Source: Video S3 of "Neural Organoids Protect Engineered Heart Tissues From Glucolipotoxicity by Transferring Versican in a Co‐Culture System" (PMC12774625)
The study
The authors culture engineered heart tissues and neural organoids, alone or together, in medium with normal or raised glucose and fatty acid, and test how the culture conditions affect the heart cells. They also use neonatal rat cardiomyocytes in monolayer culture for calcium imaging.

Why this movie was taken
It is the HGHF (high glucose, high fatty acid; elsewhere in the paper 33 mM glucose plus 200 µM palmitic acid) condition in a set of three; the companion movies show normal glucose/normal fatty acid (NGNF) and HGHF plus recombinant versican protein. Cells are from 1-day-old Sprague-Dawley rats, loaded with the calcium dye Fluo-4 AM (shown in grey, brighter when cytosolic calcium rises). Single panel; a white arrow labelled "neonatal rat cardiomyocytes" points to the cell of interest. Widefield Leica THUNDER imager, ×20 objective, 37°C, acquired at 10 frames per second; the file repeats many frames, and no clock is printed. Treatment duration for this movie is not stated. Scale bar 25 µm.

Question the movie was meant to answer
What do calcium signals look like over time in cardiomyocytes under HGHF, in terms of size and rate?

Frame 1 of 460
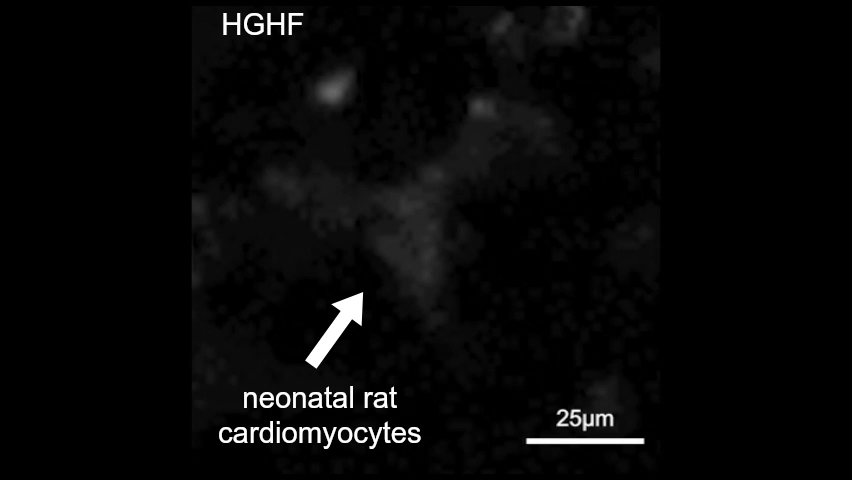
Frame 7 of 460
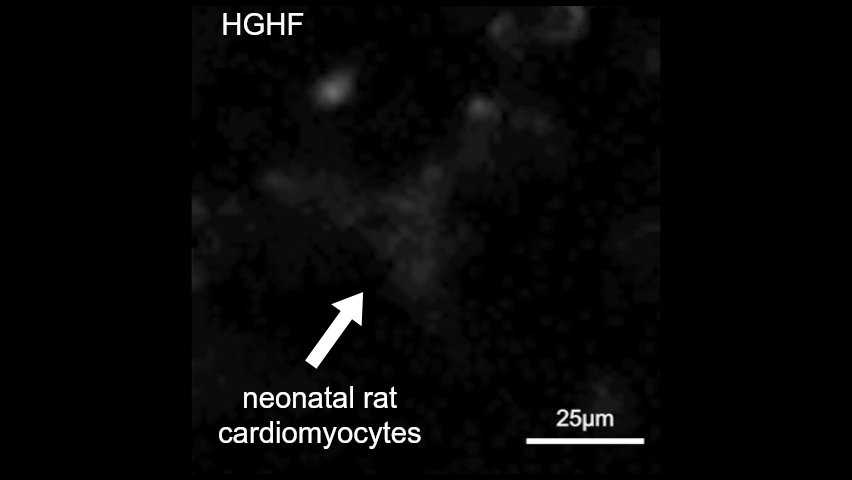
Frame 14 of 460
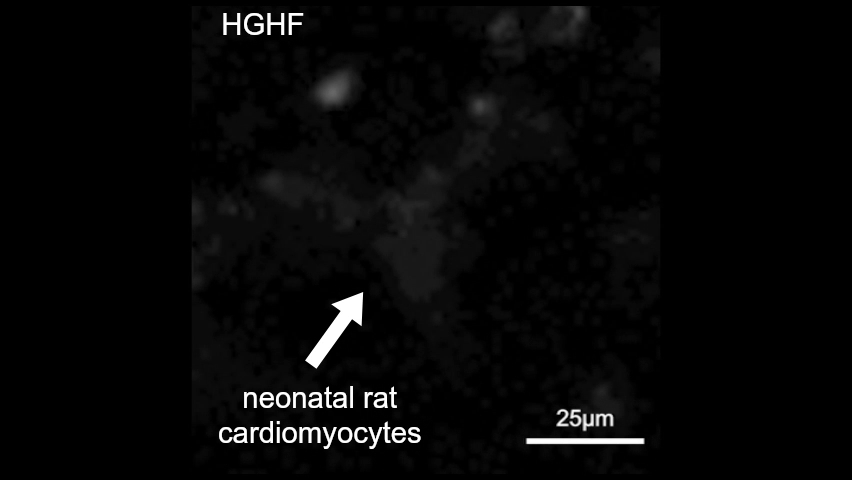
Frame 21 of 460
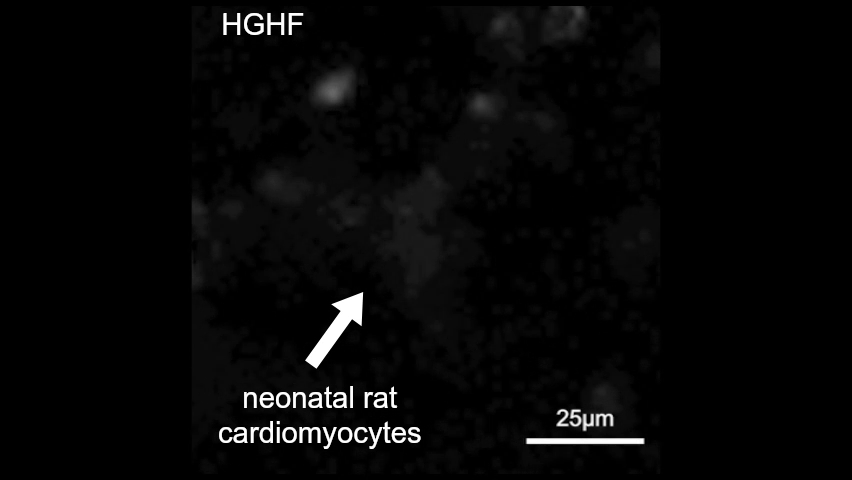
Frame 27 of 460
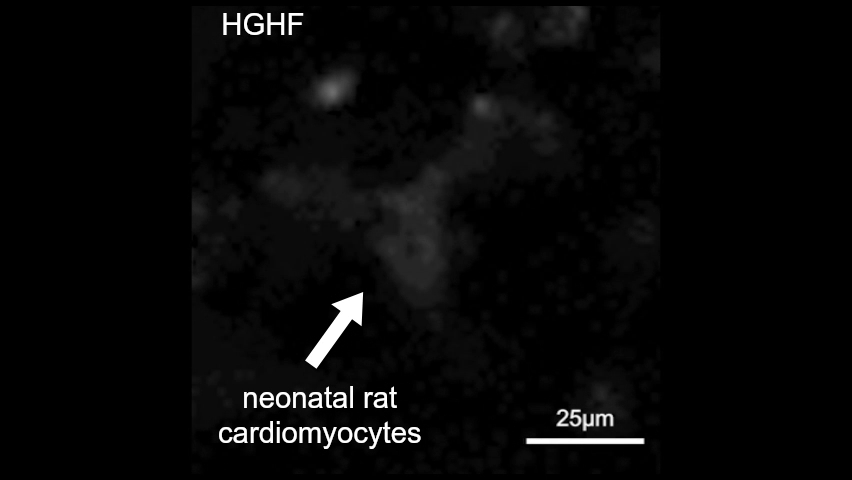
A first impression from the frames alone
One arm fills late and empties late on every beat, possibly as a neighbouring cell or a nucleus-rich compartment. The arm nearer the arrow is still patchy when the body is bright and lingers as the body fades, beat after beat. At the frame 27 upstroke it completes only about 15% of its own rise while the body completes about 60%. Scaling each region to its own rise means dye amount or thickness does not explain the order. An electrical wave should cross this distance well within one image. The candidates are a gap-junction-coupled neighbour, slower local release and uptake, or signal from a nucleus. In cardiomyocytes, nuclear calcium is known to rise and decay more slowly than cytosolic calcium, which matches both halves of the lag. The nuclear reading is my inference and is not in the notes.

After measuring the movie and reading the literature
Heart cell's arm lags its body each beat
In one cultured rat heart cell, or two touching cells that look like one, the calcium signal in one arm runs about 60 milliseconds behind the main body, rising late on 16 or 17 of 17 beats; smaller lags occur elsewhere and in normal medium, so this looks like ordinary patchiness.

On each heartbeat a cardiomyocyte's calcium should rise almost everywhere at once. Two results count against the strongest form of this finding. The arm is not alone in lagging, and how much later it empties depends on where in the grey scale one measures: counting pixels above one fixed grey level, the arm fades before the body. The movie's grey levels move in coarse steps, and the arm's whole signal is about one step.

What survives is a delay. Even if the display may bend the body's trace in any one-to-one way, the arm still runs 0.60 image late [0.50, 0.65], about 60 ms; a dimmer cell in the same field gives 0.05 [0.00, 0.15]. The rise is late on 16 of 17 beats in the middle of the arm and 17 of 17 at its tip. By its own half-level the decay is late on all matched beats, 16 of 16 and 17 of 17, by about 1.5 images, but only the delay of 0.6 is safe from display scaling. The first reader's quoted upstroke is frames 24-26, not 27.

Other artefacts fail. The codec keeps no noise memory, and a body-timed signal planted in the arm kept its rise time through six re-encodings. Subtracting haze enlarged the lag. Movement is several times too small.

What the arm is remains untested: there is no membrane or nuclear label. A spot inside the body, the neck and the right arm lag by 0.30-0.40 image, which suits variation within one cell; a dip in signal at the arm's junction hints at two touching cells. Smoothing of the body's trace fits slightly better than a simple delay, but does not exclude it. A nucleus would also be late on both flanks, yet the slow zone is elongated and dim.

In normal medium, parts of one field lag by 0.20-0.30 image; in HGHF plus versican none of four regions lags by more than 0.10 and two slightly lead. With one field per condition, nothing can be assigned to HGHF. A study of neonatal myocytes in high glucose and palmitate found no significant change in half-decay time.

The paper reports averaged traces, amplitude and rate only. Timing differences between and within myocytes are already described in intact mouse hearts. This is a genuine but ordinary regional delay in one cell or cell pair.

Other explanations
NUCLEUS (about 10%). For: in neonatal mouse myocytes nuclear transients peak and decline later than cytosolic ones (PMC4405540). Against: the slow zone is an elongated dim strip, roughly 20 by 10 micrometres, continuing into the neck; the round blob at the tip barely changes (amplitude about 2). Untested: no nuclear dye.
OUT-OF-FOCUS LIGHT FROM ANOTHER CELL (about 8%). Haze subtraction enlarged the lag, so surrounding haze dilutes it; a slow cell lying exactly over the arm cannot be excluded in widefield.
PASSIVE SPREAD OF CALCIUM FROM THE BODY, or a coupled non-muscle cell (about 5%). For: the arm looks low-pass filtered. Against: middle and tip have the same delay, 0.60 image.
CONTRACTION (about 5%). Beat-locked movement is real but several times too small; a 110 by 110 px box keeps the timing (0.40 / 5.40).
CODEC OR DISPLAY SCALING AS CAUSE OF THE DELAY (about 2%). Rejected for the delay. For the extra decay lag beyond 0.6 image, display level is a serious rival and may account for much of it.
HGHF EFFECT: cannot be tested with one field per condition; the lag also occurs, smaller, in normal medium.

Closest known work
NEAREST: PMC4290493 (opened). Beat-folded 2D calcium imaging in intact mouse hearts: adjacent myocytes differ in time to peak and by 30-60% in decay constant, and calcium removal is not synchronous within a myocyte. Same: regional or neighbour timing differences and folding of beats. Differs: adult heart, membrane dye. Left as new: only an example in a neonatal rat culture, without cell borders.
PMC4405540 (opened): neonatal mouse myocytes, nuclear transient slower in rise and decline. Same: late on both flanks, Fluo-4, 1 Hz. Differs: nucleus identified there, not here.
PMC7884338 (opened): neonatal myocytes in high glucose plus palmitate; smaller transient, shorter rise time, no significant T50 change. No regional comparison.
Seen in search only, not opened: PMC6373492, PMC10920281, PMC5081362, PMC9971815.

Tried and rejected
Beat-frequency phase map: noisy and dependent on waveform shape. First folding script failed. Centroid tracking was dominated by brightness change, replaced by gradient-based displacement. My earlier claim that the arm is chiefly slower rather than delayed was weakened by the free-transform test. The idea that this arm alone lags was dropped. Codec memory, dimness alone, haze, motion and monotone display mapping rejected as the cause of the delay. Progressive wave along the arm: not seen.

